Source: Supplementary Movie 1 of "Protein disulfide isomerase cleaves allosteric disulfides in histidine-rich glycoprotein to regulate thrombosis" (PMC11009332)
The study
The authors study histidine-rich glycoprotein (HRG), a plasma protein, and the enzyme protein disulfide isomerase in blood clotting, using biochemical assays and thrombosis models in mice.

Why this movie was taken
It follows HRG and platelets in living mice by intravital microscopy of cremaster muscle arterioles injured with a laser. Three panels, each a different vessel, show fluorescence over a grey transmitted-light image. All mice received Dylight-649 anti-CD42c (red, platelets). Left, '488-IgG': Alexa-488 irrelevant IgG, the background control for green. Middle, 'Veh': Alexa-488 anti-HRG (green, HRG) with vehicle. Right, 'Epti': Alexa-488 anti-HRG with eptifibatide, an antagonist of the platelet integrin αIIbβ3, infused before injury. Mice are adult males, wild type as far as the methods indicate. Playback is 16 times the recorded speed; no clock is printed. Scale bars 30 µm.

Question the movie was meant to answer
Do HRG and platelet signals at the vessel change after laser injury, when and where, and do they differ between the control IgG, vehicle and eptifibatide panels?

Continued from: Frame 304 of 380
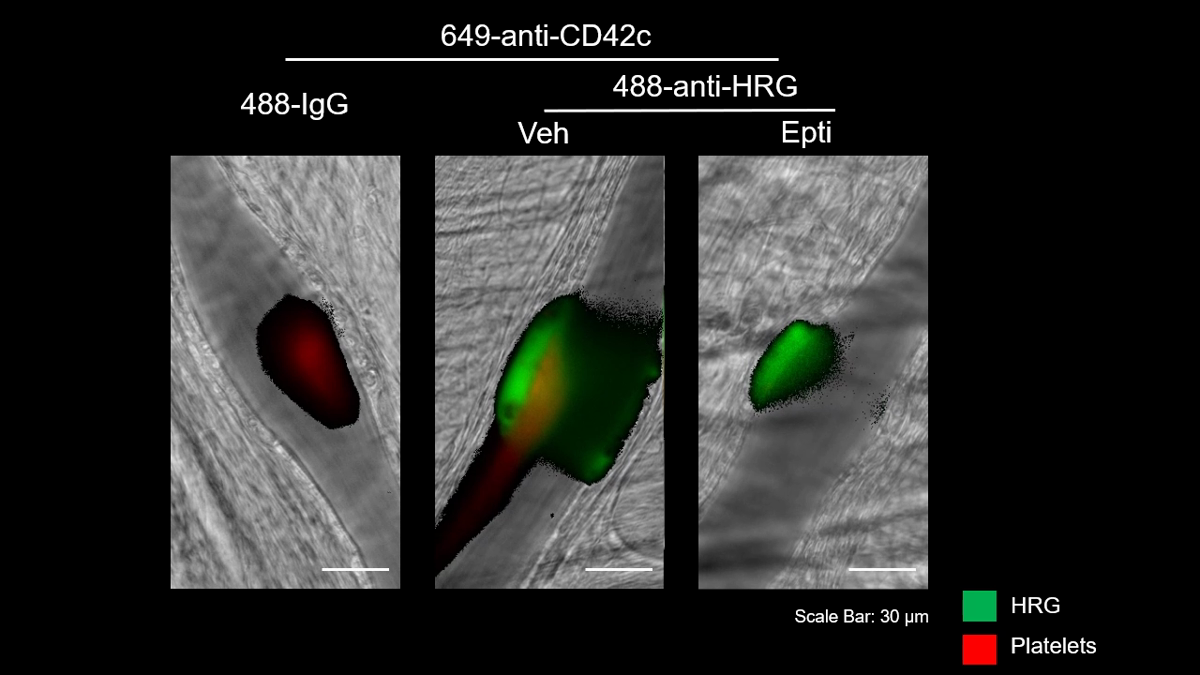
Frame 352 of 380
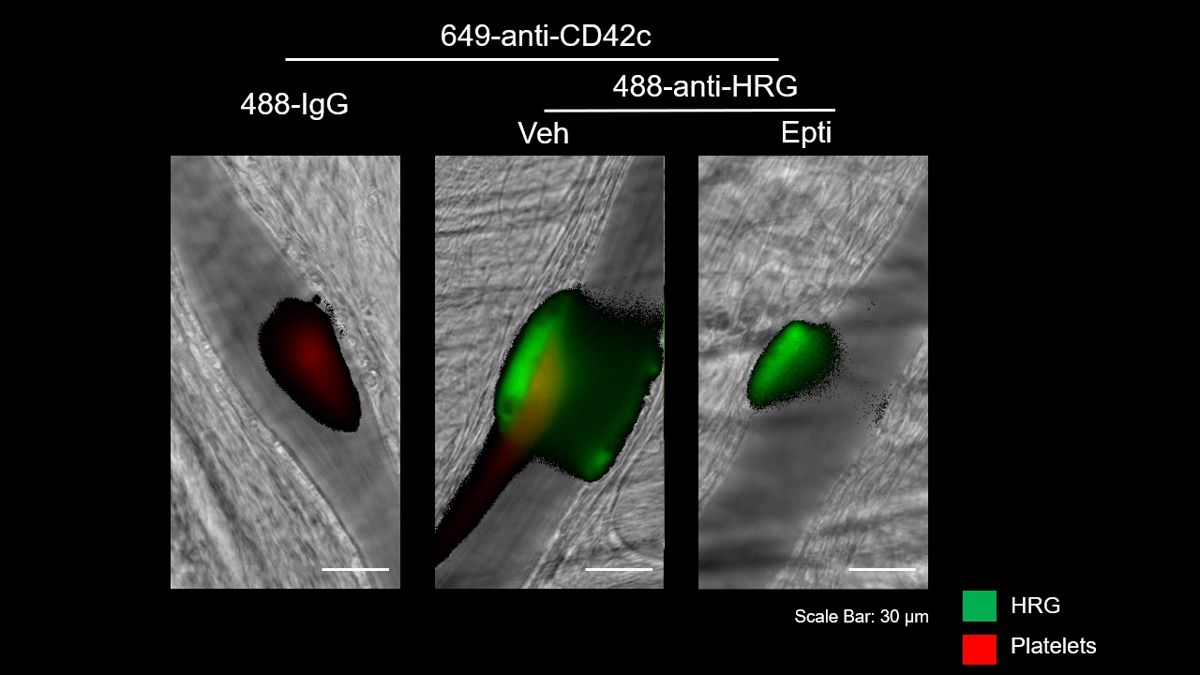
Platelet turnover continues in the eptifibatide vessel against an almost unchanging HRG deposit. At the probably upstream end of HRG where earlier cones were lost, a short platelet tip forms, spreads briefly along HRG's lumenal face and vanishes. A larger knob about 15 µm long then forms, shrinks to a detached sliver and is gone. The wall therefore still captures platelets, which weakens my suggestion that it was becoming less thrombogenic. Without αIIbβ3 links, the new arrivals are probably again too poorly joined to resist flow. HRG keeps its place and brightness throughout.

In the vehicle vessel, the platelet tail stays continuous but gradually thins and dims, so losses still slightly exceed arrivals there. The platelet body narrows only a little. HRG rises again, by roughly a sixth overall and more on the platelet-free opposite wall, so deposition there has not stopped even as platelets slowly leave. Platelets remain in this body, unlike under eptifibatide.

The IgG vessel's compact platelet core is essentially stable, still with no visible IgG.

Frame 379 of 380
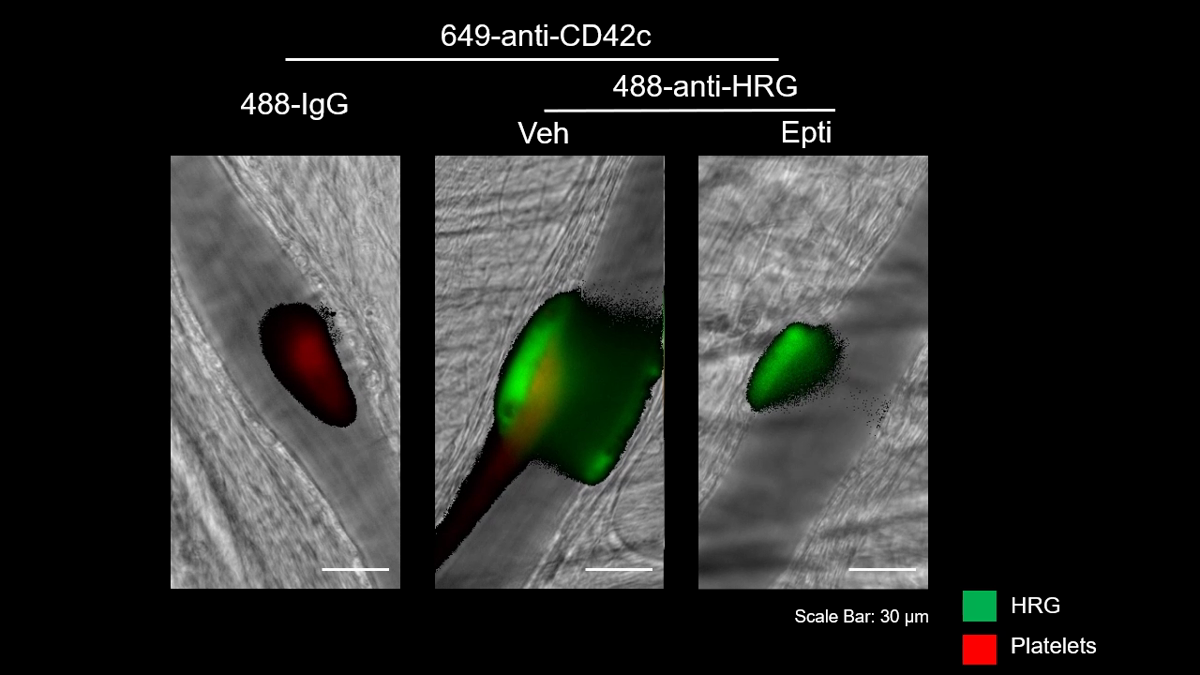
Platelets reach a near-steady state whose level depends on the vessel, while HRG holds under eptifibatide and still creeps upward with vehicle. Under eptifibatide, platelets still land and are lost: a small tip appears and vanishes at one end of the HRG deposit, then a near-threshold strand roughly 25 µm long forms and is soon gone. HRG keeps its place and brightness.

In the vehicle vessel, the platelet tail and body lose only a little more signal, so arrivals and losses nearly balance, while HRG gains several per cent on both walls. The IgG vessel's platelet core sheds one tiny tip and slims slightly, still with no visible IgG.

Overall, HRG accumulates locally without needing a stable αIIbβ3-linked aggregate, and the IgG control argues against antibody trapping. HRG and platelets also follow different time courses with vehicle: platelets peak and regress while HRG keeps building. Injured endothelium or fibrin is a likely anchor, but neither was labelled. Eptifibatide does not exclude HRG secreted from adhering platelets, so its plasma or platelet source remains open, and one vessel per condition cannot show whether the drug causes the flatter HRG course.

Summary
Laser-injured endothelium normally becomes a surface where thrombin forms, fibrin deposits and platelets adhere, while αIIbβ3-fibrinogen bridges hold platelets to each other. No clock is printed, so times are frame numbers. At frame 1 there was no local accumulation. HRG and platelets appeared under eptifibatide at frame 16, platelets in the IgG vessel at frame 30, and HRG in the vehicle vessel at frame 36. IgG-vessel platelets slid and shed along the vessel, packed into a compact core by frame 103, peaked near 140, then slimmed and dimmed. In the vehicle vessel, HRG came before a lasting platelet focus. Early platelets were lost, then a thrombus grew from about frame 103, peaked near 179 and regressed into a tail streaming from an HRG-rich site. HRG did not follow that rise and fall: it kept increasing to the end, more than doubling between frames 103 and 379. Under eptifibatide, the first platelet deposit detached by frame 45 and later platelets repeatedly landed and left. HRG there peaked near frame 36, lost about a third, then stayed nearly flat to frame 379.

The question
The movie answers partly. HRG and platelets both rise locally after injury. HRG is mainly wall-associated and persistent in the vehicle (frames 36-379) and eptifibatide (16-379) vessels. Irrelevant IgG shows no visible accumulation even beside a dense platelet core (brightest near 140), which supports specific anti-HRG signal if display settings match. Platelets form a large thrombus with vehicle (peak 179) but only a short-lived first deposit and later transient tails and knobs with eptifibatide (45, 124-126, 379), so HRG retention does not need a stable αIIbβ3-linked aggregate. Another plasma protein, vitronectin, behaved similarly in this model, reaching the wall before platelets and despite eptifibatide (PMC5321760). The continued HRG rise with vehicle and plateau with eptifibatide is a real difference between these two vessels, but one vessel each, unlike widths, no visible laser timing and unknown display scaling prevent assigning it to the drug. HRG's source and anchor remain unknown.

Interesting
1. HRG and platelets are separated in space and time. They lie side by side at frame 32, HRG dims where vehicle platelets pack in (160), HRG keeps rising as platelets regress (208-379), and the platelet tail carries no detectable HRG. HRG may bind fibrin or activated wall rather than platelets. The separation is fairly certain, the anchor is not, and slow focus change could add to the rise. The vehicle vessel in the study's Supplementary Movie 2 also gains HRG to its end. Test with fibrin and endothelial labels in confocal stacks, fibrin blockade, and platelet depletion or platelet-specific HRG loss.

2. HRG also marks the opposite wall. That signal grows several-fold with vehicle between frames 103 and 379 but is reduced to specks under eptifibatide by 379. Thrombin or activation signals might spread across the lumen, and platelets might help sustain them. I am fairly sure of the pattern but not of the cause, since scatter, injury size or focus could explain it. Test with matched injuries, optical sectioning and a thrombin sensor.

3. Under eptifibatide, late platelets repeatedly gather at the end of the HRG deposit opposite to where fragments are carried off, so probably upstream (98-130, 206, 330, 370). Platelets may catch on freshly exposed wall there, or local eddies may hold them. The place is clear; the flow direction is inferred only from shed platelets. Test with tracked red cells and endothelial labels.

4. The arterioles themselves react. The eptifibatide lumen narrows downstream from about 55 to 30-35 µm by frames 45-55, and rounded profiles line the wall near the IgG and vehicle deposits (103-379). These profiles could be contracted smooth muscle, swollen endothelium or adherent leukocytes. Narrowing is fairly certain, the cell identity is not. Test with endothelial, smooth-muscle and leukocyte markers, plus diameter measurements.

